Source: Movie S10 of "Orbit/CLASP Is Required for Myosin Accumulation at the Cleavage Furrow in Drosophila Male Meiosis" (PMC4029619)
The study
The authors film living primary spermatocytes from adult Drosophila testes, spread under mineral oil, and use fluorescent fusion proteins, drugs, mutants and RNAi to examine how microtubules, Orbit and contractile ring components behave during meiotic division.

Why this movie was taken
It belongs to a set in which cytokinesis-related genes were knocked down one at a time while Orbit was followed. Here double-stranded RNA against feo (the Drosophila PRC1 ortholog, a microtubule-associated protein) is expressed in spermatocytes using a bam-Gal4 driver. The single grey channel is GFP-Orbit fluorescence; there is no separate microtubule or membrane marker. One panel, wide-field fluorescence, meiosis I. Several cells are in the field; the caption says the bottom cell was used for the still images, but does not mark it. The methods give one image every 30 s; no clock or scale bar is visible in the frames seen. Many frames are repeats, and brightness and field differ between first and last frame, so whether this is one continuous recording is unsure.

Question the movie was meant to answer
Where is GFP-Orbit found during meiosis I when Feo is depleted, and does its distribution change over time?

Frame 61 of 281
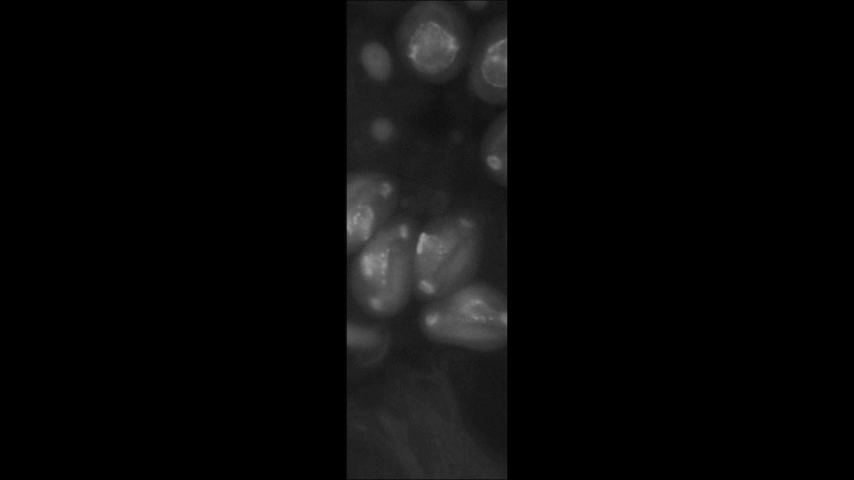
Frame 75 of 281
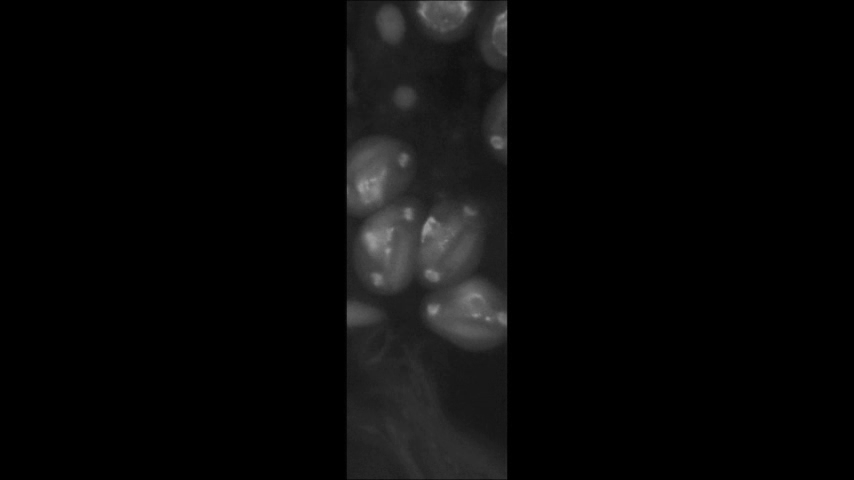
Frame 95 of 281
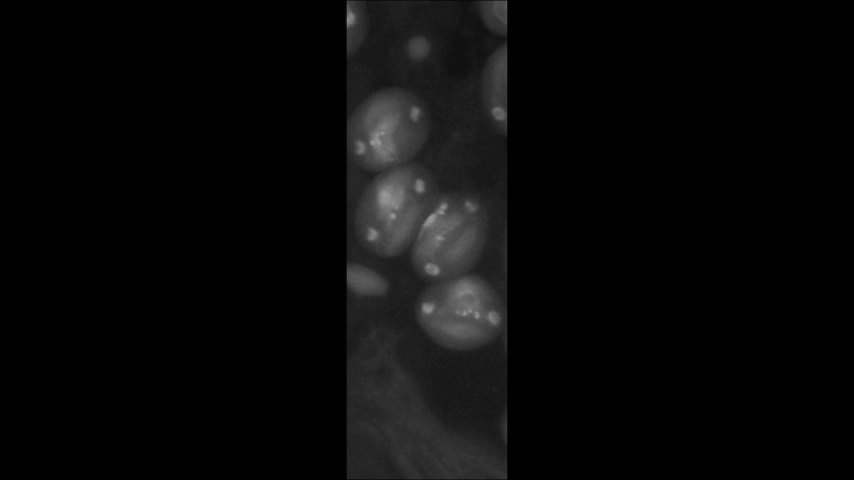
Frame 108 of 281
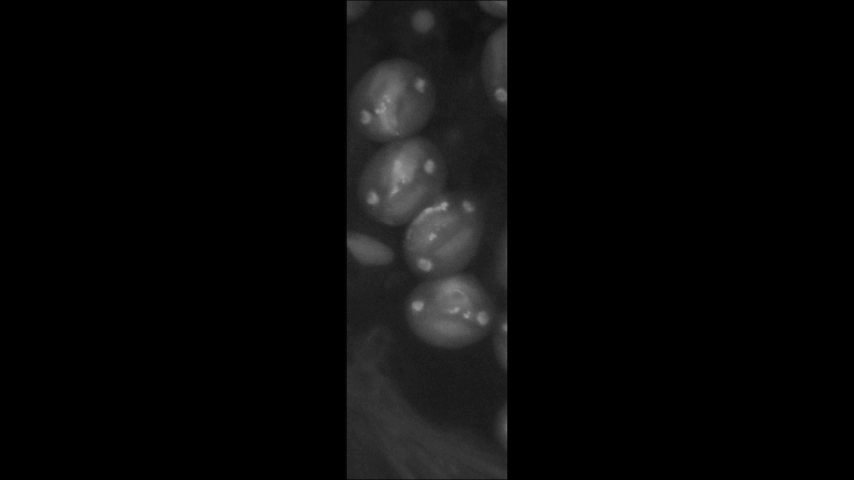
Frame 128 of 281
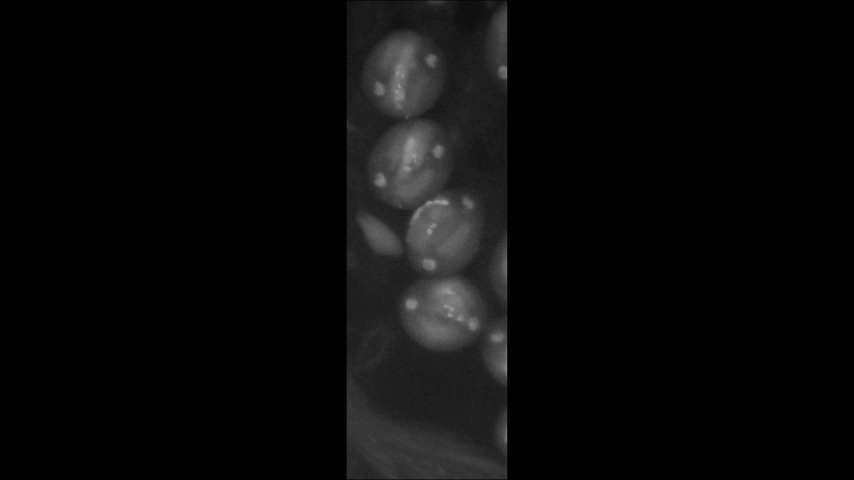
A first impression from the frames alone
An Orbit-lined dark oval closes and is replaced by a compact bright body. Seen: an arc or ring of GFP-Orbit surrounds a dark oval at about 61-119. The hollow flattens by 127-143, leaving a bright patch that becomes a rounded, brighter body by 181-191. The notes follow the puncta in this cell but not this structure. Inference: Orbit may coat a bivalent, a leftover pocket of nuclear envelope or an organelle that shrinks or turns, or Orbit may condense on a chromosome-associated microtubule mass. The pole spacing holds, so this is not elongation. A tilting ring or slow focus drift could also give the sequence.

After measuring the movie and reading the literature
Protein ring in dividing cell becomes a spot
In one of four dividing fly sperm-precursor cells examined in this movie, the microtubule-binding protein Orbit outlines a small dark oval beside the spindle axis; the oval then disappears and a rounder, but not brighter, Orbit patch is left at its edge, which may be a rearrangement of the known Orbit coat around the spindle or simply the cell rolling.

The tests that would decide what this is, a z-stack with DNA and membrane markers and a control cell in the same view, do not exist in this file. What can be said concerns one of four cells.

In fly spermatocytes the nuclear envelope persists laterally and becomes a spindle envelope in meiosis I. The authors report Orbit, the fly CLASP, on that envelope, on kinetochores and on the interior spindle.

In the lowest cell, Orbit outlines a dark oval, with an arc above and puncta below. Just before, at frames 43-57, the cell shows two arcs like a lens with puncta inside, although the ring score does not pick that up. The ring is open at 63-90 and closed at 97-117; its score peaks at 0.165 and is zero by 130, against at most 0.075 elsewhere in the cell. Neighbouring cells reach 0.10-0.142, so only two images clearly beat all controls. The fixed position over four images makes a real hollow more likely than chance.

The second half needs correcting. A patch on the rim becomes round: aspect ratio falls from 3.2 to about 1.2, and area above threshold goes from 54 pixels through zero at 103-117 to 82. But peak signal relative to the cell is 1.93 at the start and 1.86 at the end, and the regional mean is nearly flat; a small fixed disc rises from 1.61 to 1.75. So there is reshaping, with at most a small local gain. Arc and body are not proved to be the same structure.

Viewing geometry is a serious rival. The axis turns about 22 degrees in plane and the cell rounds up. Patch and puncta share a slow sideways trend, but their step-by-step movements are uncoupled and the gap between them changes from 16 to 22 to about 12 pixels. This neither proves nor excludes a roll. Focus does not step when the ring is lost, but blur after 157 adds to the late roundness.

All three neighbours have puncta with an arc or patch; in one the patch consolidates and spreads into a band at anaphase. Fig 7C, apparently that cell, has a bright spot at 5'. No full sequence was seen in four other movies, one of them unreadable.

Best reading, about even odds: ordinary prometaphase remodelling of the Orbit coat, seen in a moving cell. What the hollow contains, and whether Feo matters, is untested.

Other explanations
1. Roll or tilt of an unchanged shell, about 32%. For: flowing preparation, about 22 degrees of in-plane turn, rounding cell; patch and puncta share a slow sideways trend (Spearman 0.48, p 0.03, autocorrelated so overstated). Against: image-to-image steps are uncoupled (0.04, p 0.86), and the patch-puncta gap goes 16 to 22 to 11-13.5 px. A roll can change projected gaps, so this does not exclude it.
2. Focus drift alone, about 8%. For: blur after 157. Against: no sharpness step at ring loss.
3. Orbit actively condensing on a chromosome-associated mass or closing membrane pocket, about 7%. For: area above threshold rises from 0 to 82 px; small-disc signal rises 1.61 to 1.75. Against: peak not higher than at the start, regional mean nearly flat.
4. Chance arrangement of arc and puncta that looks like a ring, about 3%. For: neighbours score up to 0.142. Against: fixed position over four images.
Bleaching or display scaling: unlikely; values are normalised to the cell, and the brightness ramp precedes frame 61.

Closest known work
Nearest opened: PMC4029619 (source): Orbit on spindle envelope, kinetochores and interior spindle. Left as new: only a description, in 1 of 4 cells, of a ring lost as a compact rim patch forms.
PMC317275 (opened, passages): microtubules start in clustered or dispersed foci beside envelope remnants, not on chromosomes; could explain an eccentric patch, but tubulin, in asp or colcemid cells.
PMC5004606 (opened, passages): envelope persists as a spindle envelope in meiosis I; lamin and PDI, no Orbit or feo.
PMC5957430 (opened, passages): lateral envelope persists, microtubule bundles form away from poles and chromosomes; no Orbit.
PMC4042853 (opened, passages): microtubules at kinetochores and near chromatin; no Orbit imaging in what was read.
PMC1894651 (search entry only): Feo/Klp3A recruit Polo to the midzone in cultured cells.

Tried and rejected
Discarded: a dark-minimum tracker that ran into the background, and Gaussian fits that failed at 97-110; a flood-basin hollow area that leaked; a black-top-hat area that locked onto the cell edge. First pole centroids were redone. Focus step at ring loss: not found. Ring score in neighbours: came out against clear uniqueness of the ring. Rigid-roll test by patch-puncta coupling: inconclusive. Other movies: no full repeat. A C. elegans CLASP-ring search gave leads that were not opened.

